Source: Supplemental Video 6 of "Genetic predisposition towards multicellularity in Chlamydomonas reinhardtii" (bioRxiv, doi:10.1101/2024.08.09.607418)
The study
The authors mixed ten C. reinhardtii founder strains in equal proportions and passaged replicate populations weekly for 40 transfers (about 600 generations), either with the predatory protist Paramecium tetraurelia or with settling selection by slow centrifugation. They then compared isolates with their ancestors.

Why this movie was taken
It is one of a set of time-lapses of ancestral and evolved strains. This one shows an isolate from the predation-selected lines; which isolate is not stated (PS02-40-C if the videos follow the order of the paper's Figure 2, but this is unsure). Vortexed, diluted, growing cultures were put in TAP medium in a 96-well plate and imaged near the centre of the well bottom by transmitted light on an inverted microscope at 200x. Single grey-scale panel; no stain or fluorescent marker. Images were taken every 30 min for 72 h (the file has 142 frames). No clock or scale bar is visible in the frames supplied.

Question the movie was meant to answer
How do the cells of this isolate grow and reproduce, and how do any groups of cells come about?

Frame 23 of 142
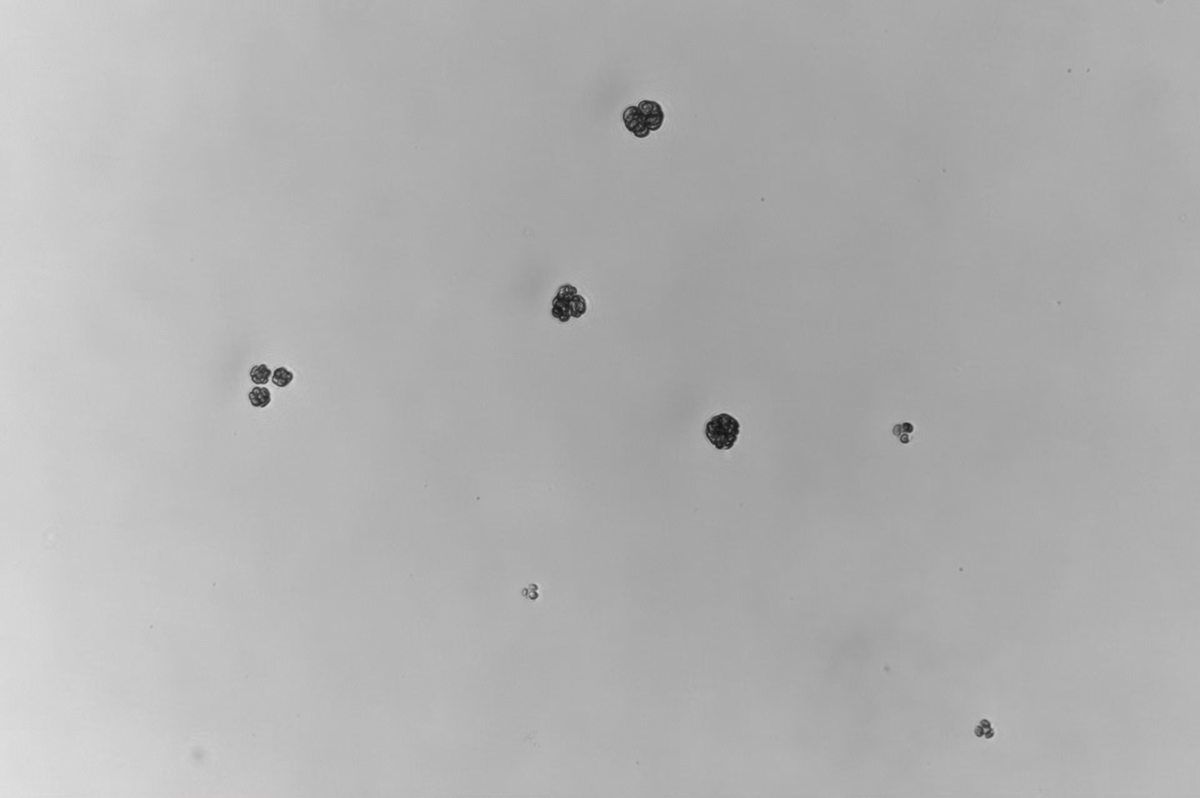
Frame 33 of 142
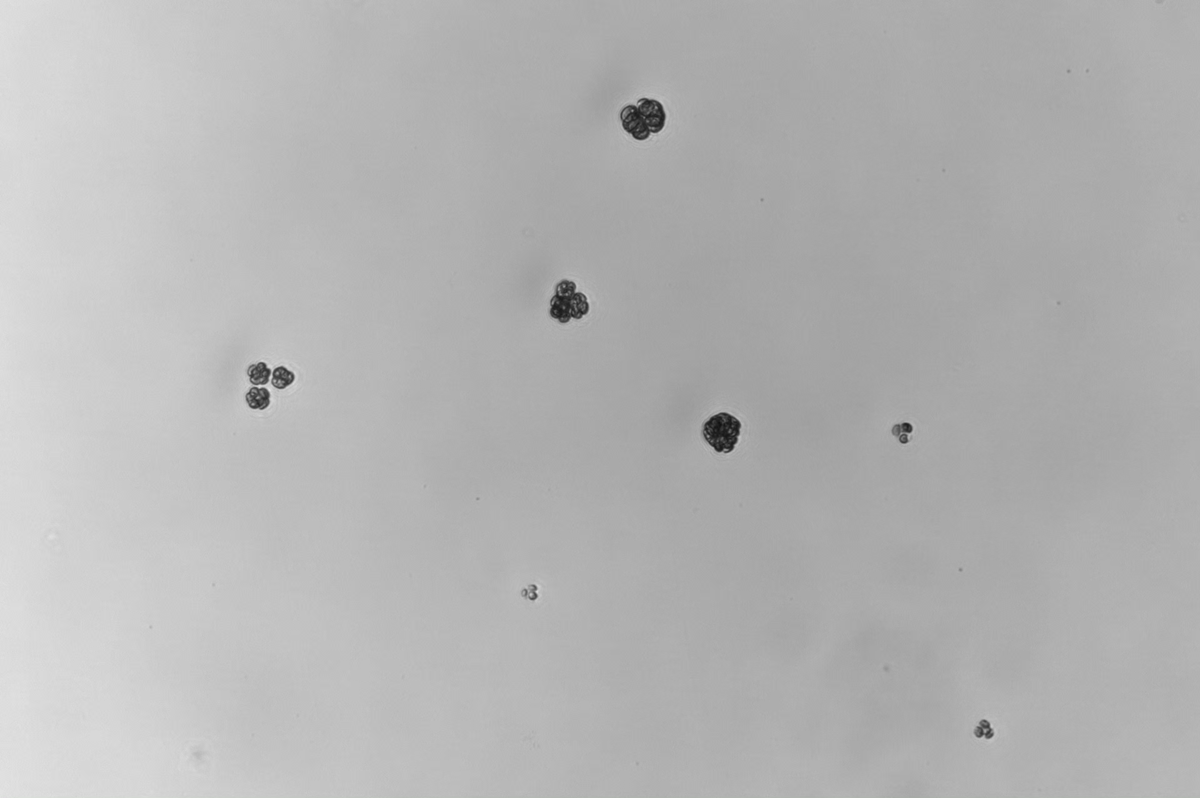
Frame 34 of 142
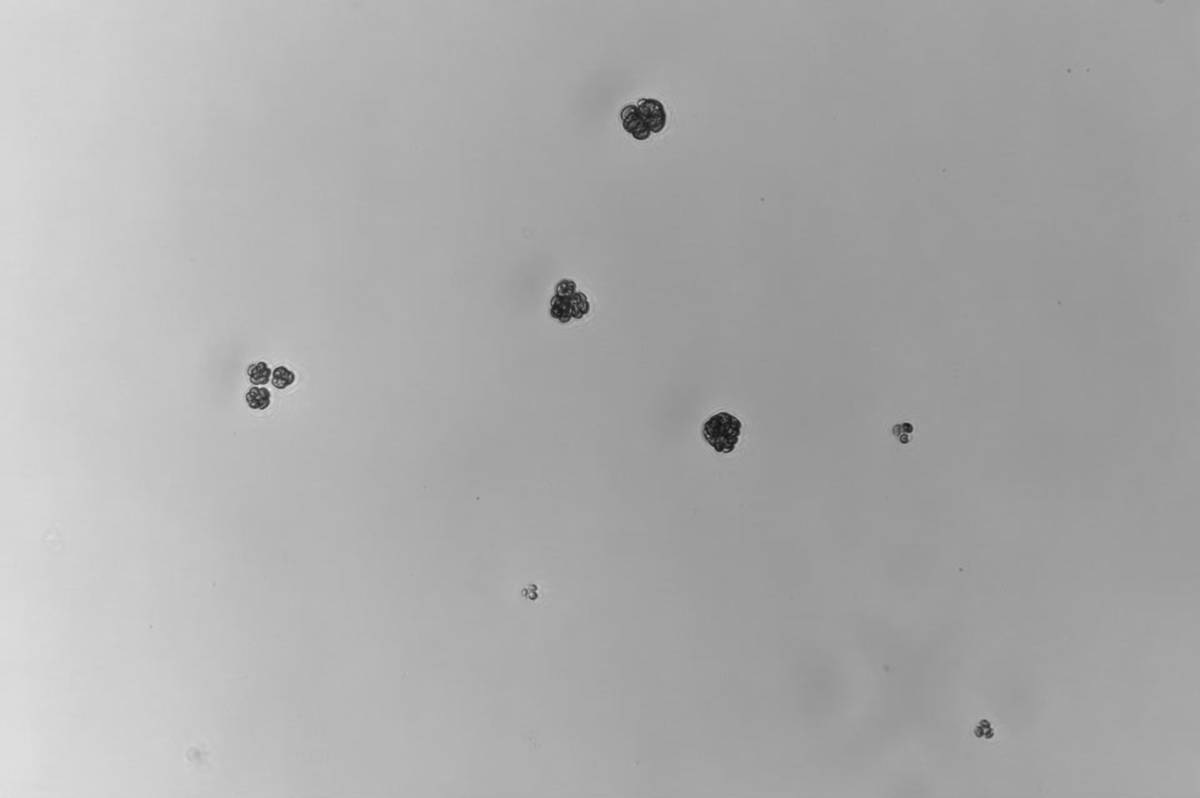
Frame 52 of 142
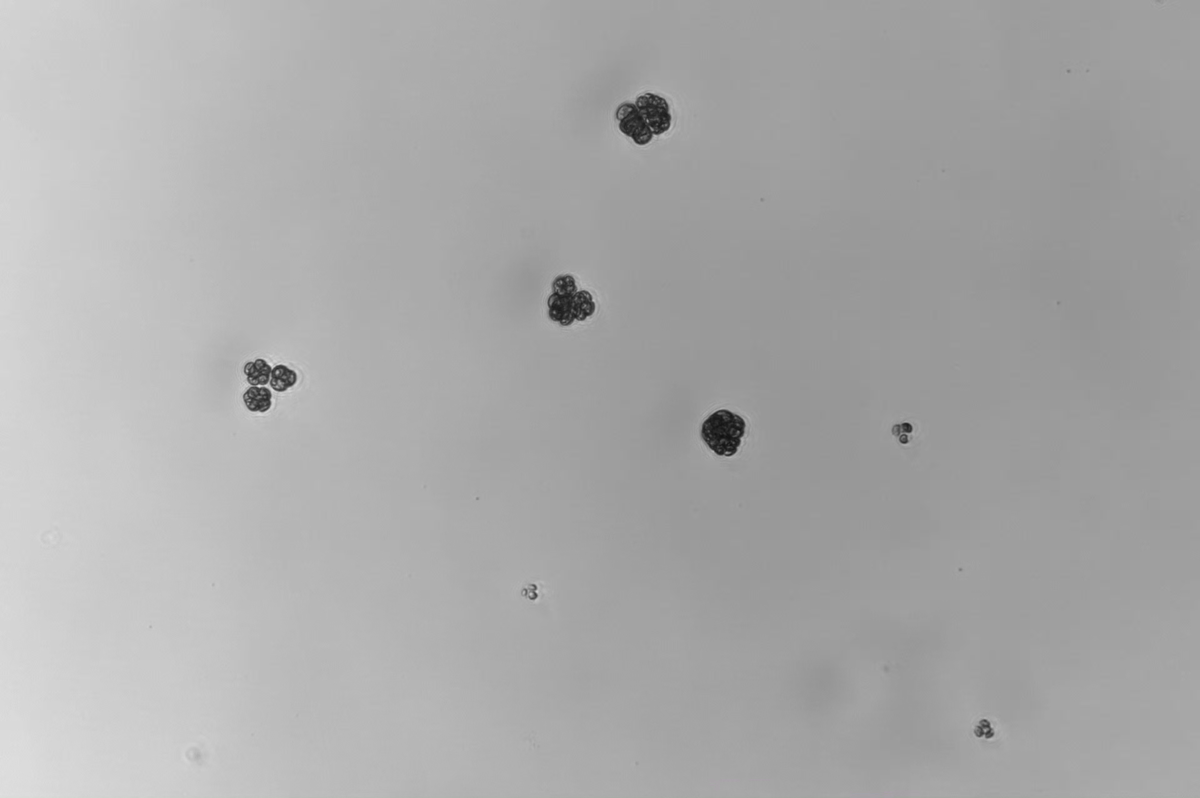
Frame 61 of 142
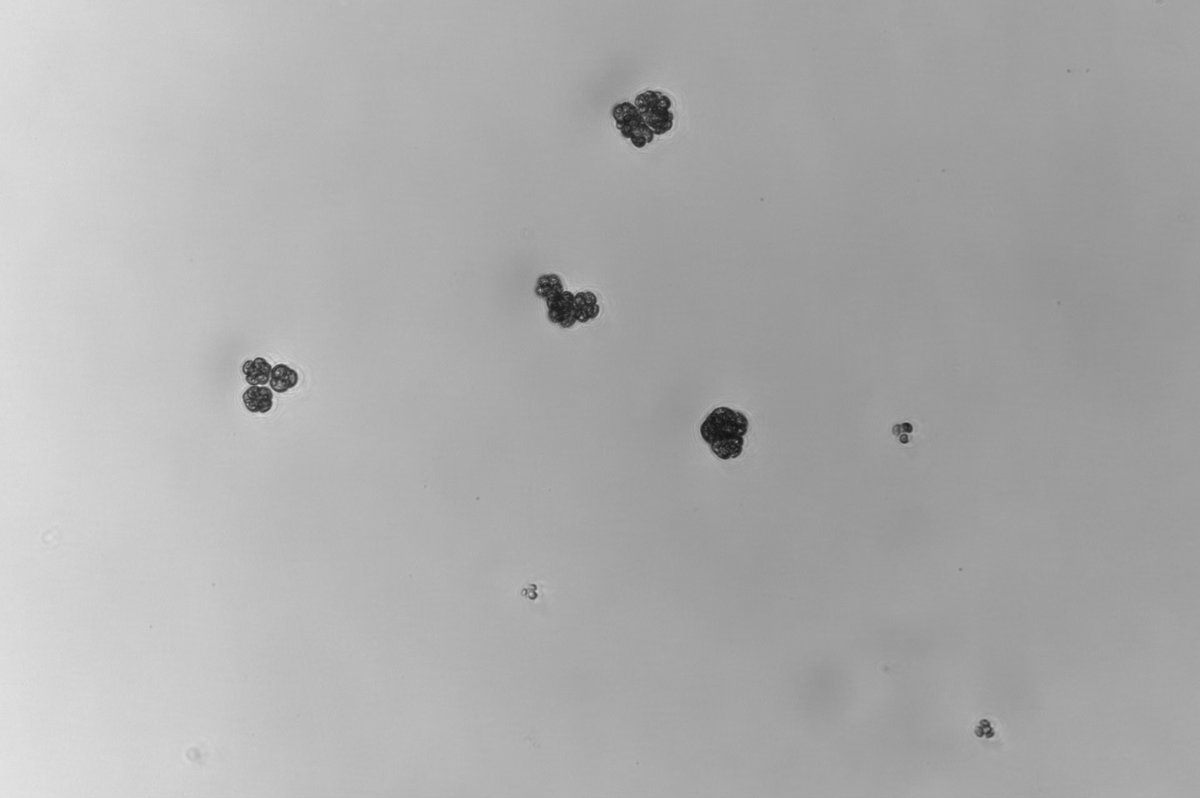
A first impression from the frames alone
Packets open after a similar delay from their own fission, as if release has its own timer or size threshold. Seen: the trio's mothers are cleaved by about 8-9.5 h, and knots open at about 60.5 h and probably 64 h, a delay of about 51-55 h. The uppermost group's upper lobe divides at about 17-19 h, and packets on that side open at about 66 and 70 h, about 47-52 h later. The packet on its opposite end, partitioned near 30.5 h, is still closed at 70.5 h. The neighbouring group's outer lobe loosens about 41 h after fission and the compact group's clusters about 44 h after, though lineage is harder to trace there. Late-dividing packets therefore open late, even beside open ones, which argues against a medium-wide signal such as diffusible hatching enzyme. Inference: each packet is released by its own age, its size or the growth stage of its daughters. Few packets can be traced, and the range is about 41-55 h.

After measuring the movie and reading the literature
Packets of algal cells open late and unevenly
In this evolved multicellular alga, 10 of 18 packets of daughter cells that could be scored opened during filming, roughly 39 to 58 hours after their mother cell divided; packets that formed late mostly stayed shut, but the delay was too variable to show a clock, and what triggers opening was not tested.

What could not be tested comes first. No movie alters growth, wall or medium, the ancestor gave no traceable fission-to-release sequence, and one measurement goes against the finding: among 9 packets cleaved before 12 h, fission time does not predict opening (concordance 0.58; r = -0.06 in the 8 that opened). A timer is therefore not shown.

What is seen is long retention. Chlamydomonas divides by multiple fission inside the mother wall and normally hatches soon afterwards (established knowledge). Here three single cells cleaved between 7.5 and 9.5 h, and their daughters grew inside the old wall for two days; the bottom packet opened at 60.5 h, the top at about 64 h, and the third only loosened. Across four groups, 10 of 18 scored packets opened, 39-58.5 h after fission.

Late packets mostly stayed shut: 8 of 9 that cleaved before 12 h opened, 2 of 4 at 16-18.5 h, and 0 of 5 after 24 h. Those five were only about 35-44 h old at the end, so the ordering (0.86 overall, 0.82 within groups) is partly built in by the end of filming. Video 7 shows the same early-late order in one late trio against three early groups.

Same-age packets differ widely. In the neighbouring group, cells cleaved within 1.5 h came apart at about 48.5, 58.5 and 66 h, and in the upper group two sisters were closed when two had opened.

Opening is local: packets come apart one at a time beside closed ones. What sets it is inference. Four released daughters measured 20.3-22.1 px, against 19.4-20.5 px for three mothers, matched only in the trio. This fits opening about one growth cycle late, but the neighbour's lower pieces had already divided again, and a packet of about 44 px stayed closed while others opened at 41-46 px. Random rupture after a minimum age is not excluded. Staggering argues against a medium-wide trigger, not against hatching enzyme inside each packet.

The source paper reports clonal development within clusters and, in what was read, no release timing. Herron 2019, the nearest paper opened, describes descendants embedded in the maternal wall and multicellular propagules. What remains new is a rough delay and a staggered order, for one isolate in one well. Blinded lineage tracing in the replicate wells, with longer filming and the ancestor alongside, is the next test.

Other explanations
These overlap; the figures are not exclusive.
1. Fixed-delay timer. For: 0 of 5 packets cleaved after 24 h opened, against 8 of 9 cleaved before 12 h. Against: in the early cohort delay scatters as much as opening time (6.9 vs 6.8 h). About 0.08 as a precise clock.
2. Packet-size threshold. For: three opening packets lie at 41-46 px and one late closed packet is 35 px. Against: one closed packet at about 44 px; only five usable packets; size and age rise together. About 0.2 as a contributor.
3. Random or mechanical rupture after a minimum age, truncated at 70.5 h. For: wide spread; packets cleaved after 24 h could not have shown a 50 h delay, which builds in part of the ordering. Not excluded; about 0.45.
4. Group, position or nested outer walls. For: group mean opening runs from 52 to 68 h; the compact group's outer envelope opens at about 30.5 h, before its packets. Against: old and young packets differ inside 2 of 2 groups that contain both. About 0.25 as a contributor.
5. Medium-wide hatching enzyme. Against: no simultaneous opening in 4 of 4 groups. But few cells in 200 microlitres would dilute any enzyme, so a diffusible enzyme acting inside each packet is not excluded. About 0.05 as a medium-wide trigger.
6. Focus or overlap. Opening persists and cells separate, so not a full explanation; times in dark stacked lobes are uncertain by hours.

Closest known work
NEAREST, OPENED: PMC6382799 (Herron 2019). Same kind of selection and 72 h movies; B2-11, B2-03 and B2-04 grow as descendants embedded in the maternal wall and release multicellular propagules of up to 64 cells; it describes palmelloids as failure to escape the mother wall. Left as new: a rough delay (39-58.5 h, 10 of 18 packets) and the staggered, packet-by-packet order; no such delay is in the passages read.
OPENED: PMC8270964, rotifer-evolved cell groups; nothing on packet opening time in the passages read.
SEARCH ENTRY ONLY: PMC11638089, metalloproteinases needed for hatching; cites Kubo 2009, sporangin in specific cell-cycle phases and on daughter flagella within the sporangial wall. PMC5607191, FAP265 needed for hatching. PMC2955706, interdivision timer; PMC4841777 and PMC10977881, size control of division. These concern normal hatching or division, not opening in evolved clusters.
COULD NOT OPEN: Kim et al., PMC11852342.

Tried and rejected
Fixed-delay timer: rejected as a precise clock. Watershed sizes of touching packets: upper-group closed packets, compact-group cells (9-12 px), trio-top and Video 7 trio were cut or merged wrongly and discarded after viewing the overlay. Crops that missed their target were remade. Ancestor control: attempted, no traceable fission in the crop. Tests the claim needs and that could not be run: growth-rate change, conditioned medium, ancestor delay, blinded lineage trace in replicate wells, filming beyond 70.5 h.

